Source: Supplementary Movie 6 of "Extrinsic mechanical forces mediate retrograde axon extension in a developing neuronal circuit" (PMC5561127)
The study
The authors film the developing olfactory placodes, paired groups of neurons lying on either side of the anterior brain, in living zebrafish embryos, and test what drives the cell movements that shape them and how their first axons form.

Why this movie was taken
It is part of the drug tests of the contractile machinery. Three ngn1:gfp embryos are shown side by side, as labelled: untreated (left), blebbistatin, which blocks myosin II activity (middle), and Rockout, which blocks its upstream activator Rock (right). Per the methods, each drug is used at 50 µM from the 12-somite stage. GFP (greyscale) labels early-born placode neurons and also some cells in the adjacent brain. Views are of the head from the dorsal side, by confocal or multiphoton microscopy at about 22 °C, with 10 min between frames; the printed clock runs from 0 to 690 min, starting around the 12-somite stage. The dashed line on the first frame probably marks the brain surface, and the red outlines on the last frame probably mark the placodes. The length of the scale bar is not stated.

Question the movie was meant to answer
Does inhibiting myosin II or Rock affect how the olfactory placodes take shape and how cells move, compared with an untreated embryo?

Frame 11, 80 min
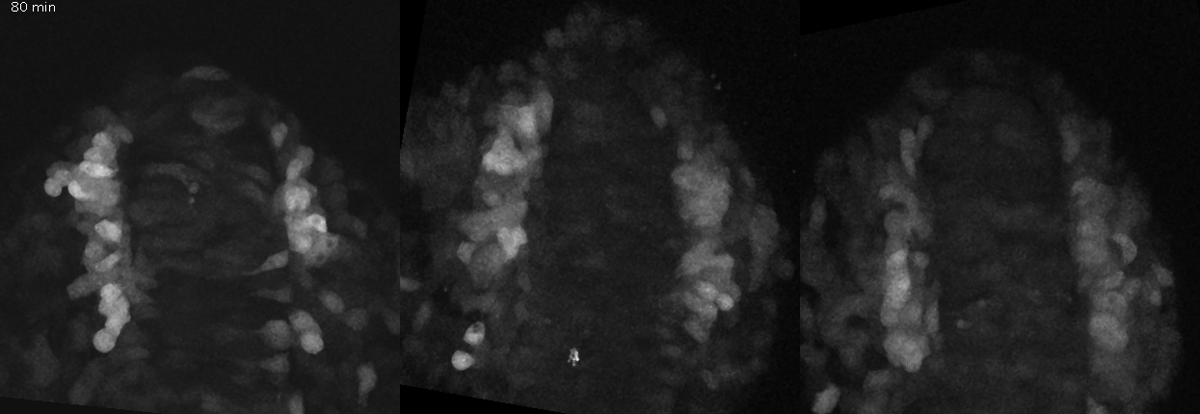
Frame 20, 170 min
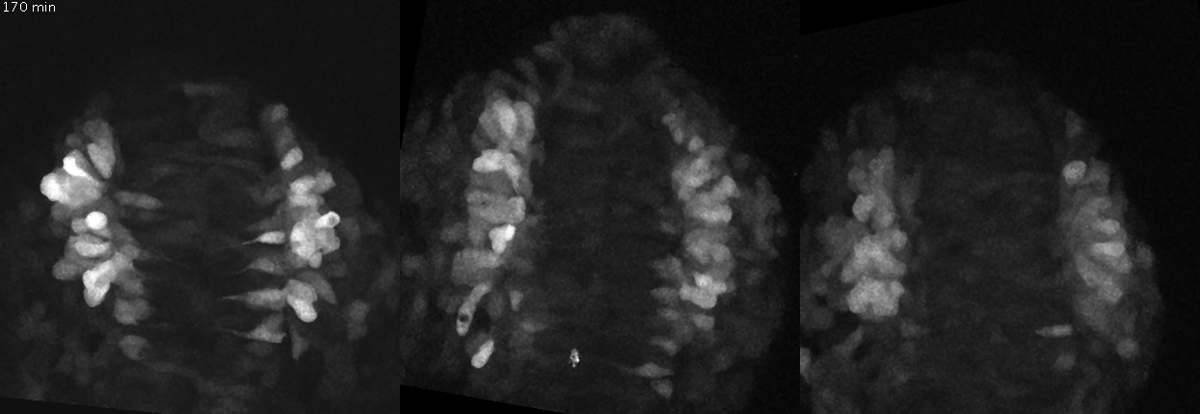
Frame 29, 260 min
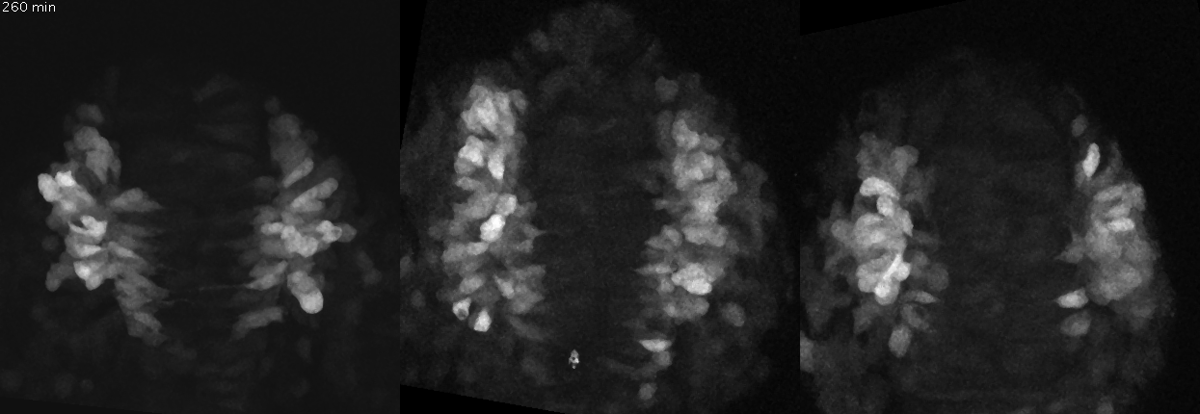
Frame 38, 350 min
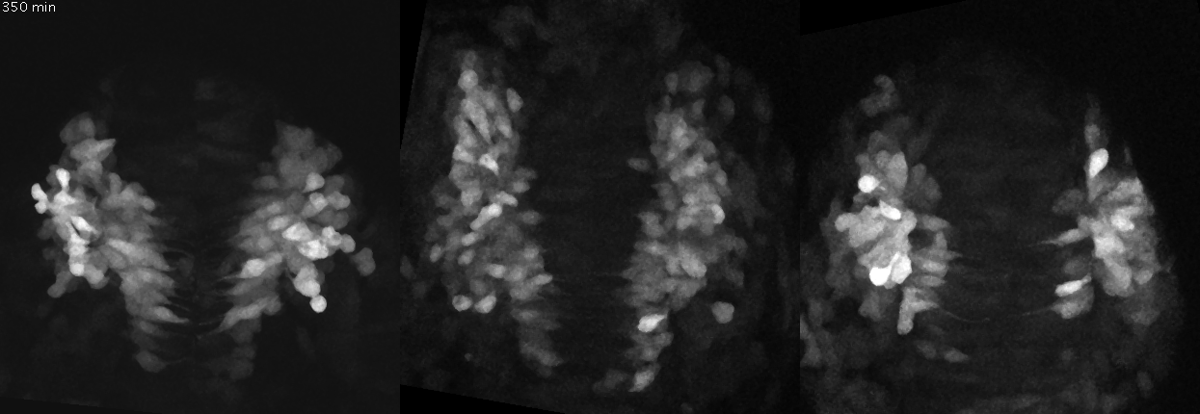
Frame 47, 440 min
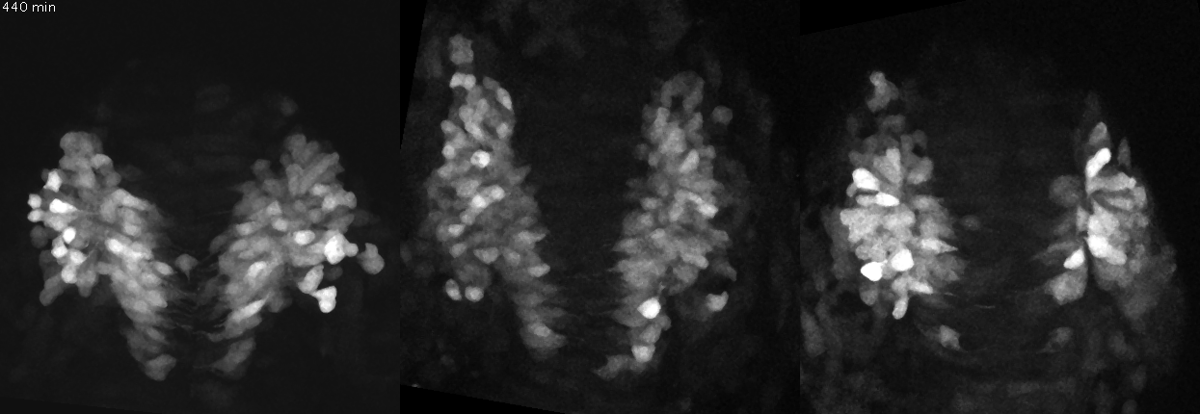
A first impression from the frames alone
Front cells fail or reverse direction under both drugs while rear cells still advance. Rear cells move forward early in all three embryos. Untreated front cells draw back, but Rockout front cells move forward with the strip and blebbistatin front cells stay put or straggle forward later. Established knowledge: Rock activates myosin II. Inference: the two ends may use different machinery, with front cells pulling themselves back by contractility while rear cells are partly carried or use a less myosin-dependent mode. A uniform drug effect would slow both ends equally.

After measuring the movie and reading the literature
Front placode cells fail to retreat under drugs
When myosin II or Rock is blocked, cells at the front of the zebrafish nose placode do not draw back while rear cells still advance, as the authors already plot; but in this movie the whole placode also shifts forward, and measured against its centre the rear converges less too, so the contrast does not show that only the front needs contractility.

What could not be tested comes first: with one embryo per condition in projection, tissue flow cannot be told from mounting drift, and front-only or rear-only loss of myosin cannot be examined. Bootstraps are over cells, not embryos.

The olfactory placode begins as a strip along the brain and shortens as front cells retreat and rear cells advance. The reader saw that under blebbistatin and Rockout the rear advances but the front does not retreat, and proposed different machinery at the two ends.

The observation is real in image coordinates. Over about 480 min, front, central and rear cells moved -16, -2 and +27 um untreated (n 11, 26, 20), +9, +16 and +34 um in blebbistatin (n 17, 28, 25) and +19, +32 and +46 um in Rockout (n 6, 27, 15) (plus is forward). Kymographs agree. The same tracker finds front retreat in a second untreated embryo. Field jumps are too small to explain it.

The inference is not supported by this movie. In both drug embryos all three groups are displaced forward together: the centre moves +15 and +32 um, against -3. Relative to the centre, rear convergence is 18 and 16 um against 30 untreated, intervals of the difference excluding zero. Front convergence is 7 um under blebbistatin and 14 in Rockout against 14, neither significantly different. So the rear is not clearly spared. Nor is it clearly hit harder: blebbistatin's loss is proportionally alike at both ends.

Several results weaken my reading. Rear slopes in the drugs overlap those of the second untreated embryo, whose rear cells also start further back. Rockout's early slope is hardly reduced. The two untreated embryos differ by 17 um in centre shift. The paper's replicated tracks find posterior persistence unchanged.

The source paper already reports and plots the contrast: anterior and central but not posterior cells are altered, with tracks from four Rockout and two blebbistatin embryos. It also reports forward skin movement under both drugs and says this precludes a conclusion about autonomy. Mosaic DN-RhoA cells are misplaced at both ends.

What remains is the centre-based comparison, which suggests that forward transport may add to rear motion and cancel front motion. That is inference. Reanalysing the paper's 3D tracks relative to central cells would decide. Overall: a confirmed, already published observation, with an interpretation this movie does not support.

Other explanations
1. Front cells need contractility and rear cells do not, the reader's idea (about 25%). For: SFig 8, image coordinates as far as stated; myosin II foci in anterior converging cells; blebbistatin's proportional loss is slightly larger in front (48% vs 40%). Against: rear convergence also lower when centred; DN-RhoA cells ectopic behind too. The deciding test, front-only or rear-only myosin block, cannot be run here.
2. Mounting or whole-embryo drift (about 20% as main cause of the sign reversal; likely contributor). For: two untreated embryos differ by about 17 um in centre shift (-3.3 vs -20.5; brain tip of Movie 2 set by eye, window about 440 min); no drift correction in the 2017 Methods passages searched, while the later paper subtracts drift. Against: no single jump is big enough; the paper sees forward skin motion in several embryos.
3. Stage or starting-pattern mismatch: the Rockout placode starts further back; may exaggerate that panel.
4. General toxicity: unlikely; Rockout leaves placode cell speeds unchanged (SFig 8c-e), and Methods say the drugs did not impair development or viability.

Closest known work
PMC5561127 (the source, opened): same movie, same front/rear contrast, with tracks from more embryos. Left as new: only the comparison relative to the placode centre, one embryo per condition. PMC11666240 (passages opened): laminin gamma1 mutants, anterior displacement of anterior, central and posterior placode cells, drift subtracted; different perturbation. PMC13478634 (not opened, abstract opening): nostril opening above the olfactory placode, a later process.

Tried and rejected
Stage jumps as the whole cause: too small. Head-tip edge as drift landmark: unreliable threshold. Brain cells as reference: they flow forward themselves. Dim lateral tracks as skin: not separable from dim placode cells. 'Rear more affected than front': 3 of 4 comparisons include zero; only Rockout vs untreated excludes it, barely (-15.7 [-37.0,-0.4]); not claimed. My earlier wording 'the rear loses at least as much as the front' is withdrawn: in proportion blebbistatin loses about the same at both ends. Contrary sub-window: Rockout frames 20-53 gives rear convergence 22.1 against 12.1 untreated, but with 1 and 2 rear cells.

